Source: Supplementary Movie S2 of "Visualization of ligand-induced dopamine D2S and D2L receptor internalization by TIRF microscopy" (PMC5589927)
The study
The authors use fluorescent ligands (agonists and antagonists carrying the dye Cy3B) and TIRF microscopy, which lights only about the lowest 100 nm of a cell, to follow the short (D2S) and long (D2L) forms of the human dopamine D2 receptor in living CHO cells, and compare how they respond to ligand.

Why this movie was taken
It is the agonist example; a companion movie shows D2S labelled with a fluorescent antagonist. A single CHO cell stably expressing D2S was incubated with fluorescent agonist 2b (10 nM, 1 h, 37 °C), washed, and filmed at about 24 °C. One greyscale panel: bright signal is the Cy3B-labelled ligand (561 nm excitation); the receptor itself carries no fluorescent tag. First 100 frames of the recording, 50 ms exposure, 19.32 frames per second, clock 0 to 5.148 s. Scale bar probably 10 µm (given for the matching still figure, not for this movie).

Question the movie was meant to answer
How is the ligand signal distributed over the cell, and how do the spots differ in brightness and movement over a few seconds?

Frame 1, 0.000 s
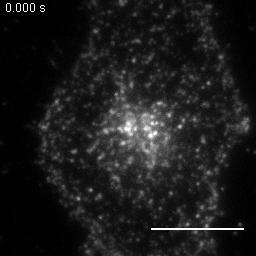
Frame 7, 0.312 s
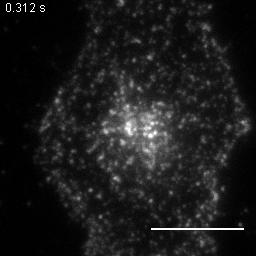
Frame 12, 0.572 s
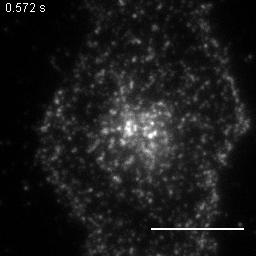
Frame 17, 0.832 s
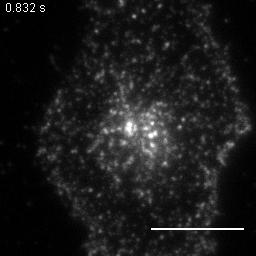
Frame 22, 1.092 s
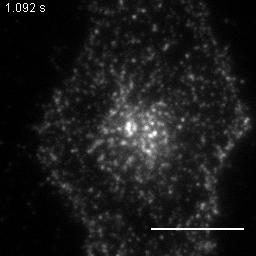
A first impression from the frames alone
Bright agonist spots are the stationary ones all over the cell, not only in the central pool. Seen: isolated brighter spots on the outer basal membrane keep their places over several sampled frames, while dim neighbours reshuffle. My notes found that after 0.3 s about a third of the dimmest quarter of spots but about four fifths of the brightest are still in place; in the companion antagonist cell even the brightest mostly move. Known: agonist-activated GPCRs can enter clathrin-coated pits and endosomes. Inference: agonist may create a dispersed population of small, immobile, multi-ligand sites (pits, nanodomains or vesicles close to the membrane) besides the central pool. Caveats: bright spots are easier to find again, and this is one cell per ligand.

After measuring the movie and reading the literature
Scattered bright agonist spots mostly stay put
In 2 of 2 cells labelled with a fluorescent dopamine-receptor agonist, brighter spots outside the central pool are much more likely to stay in place than dim ones, while in the 1 antagonist cell brightness hardly matters; the likeliest but untested reason is small endocytic vesicles of the kind the authors already describe.

Outside the central pool, most D2S-ligand spots wander and a minority stay where they are; the brighter a spot, the likelier it is to stay. This holds in 2 of 2 agonist cells. In S2 the dimmest quarter is re-found in place after 0.3 s 26% of the time and the brightest 72%; in S3a 25% and 81%, or 24% and 68% with a cleaner mask. In the 1 antagonist cell it is 26% and 35%. Fixed sites occur at 0.32 and 0.24-0.32 per µm2 with agonist and 0.10 with antagonist, and in S2 extend more than 6 µm from the pool.

What went against the claim: counted once per site, integrated brightness is only 1.35 times that of moving spots in S2 (95% 1.01-1.77) and 1.14 times in S3a (not significant), against 0.97 in S1. An earlier pooled figure of 1.7-1.8 overcounted long-lived sites. About a third of the brightest S2 outer detections are not on fixed sites, and brightness correlates only weakly with D along tracks. 'Brighter means likelier to stay' is shown; 'the sites hold several ligands' is not.

The worry about easier re-finding is partly right. Planted dim immobile spots are often missed, but brighter ones are nearly all recovered and planted moving spots are lost at every brightness. Simulations without fixed spots, or with ordinary-brightness fixed spots, do not reproduce the agonist slope, though the brightness they require is above the per-site measurement.

Compartment and cause are untested: no coat or endosome marker, no step counting, no inhibitor. In the one cell filmed before and after borohydride, scattered fixed sites remain and form a larger share of the surviving spots, in line with Fig. 4a. That favours small vesicles, with coated pits a possible part. But sites could not be matched one to one, and most surviving outer spots are not fixed.

The authors already state that agonist puncta are brighter and confined, show one from this cell, and assign them to internalised receptors. Agonist-driven D2R clustering at pits and immobilisation of AT1R are published, while brief dopamine left the D2R immobile fraction unchanged. What remains new is a count outside the pool in two agonist cells and one antagonist cell, from display-scaled 8-bit movies: an expected result.

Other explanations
1. Surface coated pits or arrested surface nanodomains as the main population: about 20%. For: published agonist-driven D2R clustering at pits in TIRF; sites fade or vanish within seconds. Against: protected fixed sites in S3b. No marker, so untested.

2. Agonist-stabilised dimers that are slower: about 5%. Fits a small brightness excess; against, published D2 dimers keep diffusing, only slightly slower.

3. Detection bias, motion blur or overlap as the full cause: about 3%. Synthetic movies with no fixed spots give survival 0.20-0.35 across brightness; equal-brightness fixed spots at 0.33/µm2 give 0.36-0.56; a true 1.5-2x brightness gives 0.26-0.32 rising to 0.83-0.93, like S2. Against my reading, the direct per-site excess (1.35x, 1.14x) is below that 1.5-2x, so part of the slope remains unexplained. These effects do explain the weak slope in S1.

4. Ordinary differences between cells, labelling density or membrane proximity, not ligand class: about 10%. Two agonist cells agree but the antagonist control is a single cell.

5. Ligand stuck to glass: about 2%. Off-cell density is about 0.012/µm2; spiperone leaves few spots.

6. Pool spill-over: rejected in S2, as the link persists >6 µm away.

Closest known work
Nearest: PMC5589927 (source, opened). Same cells; already reports that agonist puncta are bright and confined, and calls them internalised. What is left as new is only the count outside the pool and the mobility-by-brightness comparison, in 2 agonist cells and 1 antagonist cell.

PMC13381900 (opened in passages, 2026): SEP-D2R in TIRF goes from homogeneous to clustered within about 100 s of quinpirole, and D2R puncta form as endosomes; HEK cells with added GRK2 and beta-arrestin2; no spot mobility-brightness analysis in the passages read.

PMC5913388 (opened in passages): D2R single-molecule tracking; about 20% immobile before and 20-120 s after dopamine, unchanged. This speaks against a quick agonist effect on immobility; here exposure is 1 h.

PMC5018964 (opened in passages): same laboratory; D2L diffuses at 0.08-0.1 µm2/s; agonist raises dimers from about 30% to 45%.

PMC10778740 (opened in passages): agonists move AT1R to an immobile, more oligomeric state, abolished by beta-arrestin knockout. Same kind of effect, other receptor.

PMC8401772 (opened in passages): reports that agonist slows D2L; no link to ligand number seen.

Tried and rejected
Drift, frozen frames, bleaching as causes. Detection bias by planting; blur, overlap and site selection by simulation: not enough for the full effect. Pool spill-over. Glass adhesion. Matching sites across NaBH4: uninformative. Bleaching steps: traces fluctuate too much. The pooled brightness test of a check was replaced by the per-site test of a check, which weakened it. The first S3 masks took in background (S3b) or labels and were replaced. Track-based D: weak correlations only.

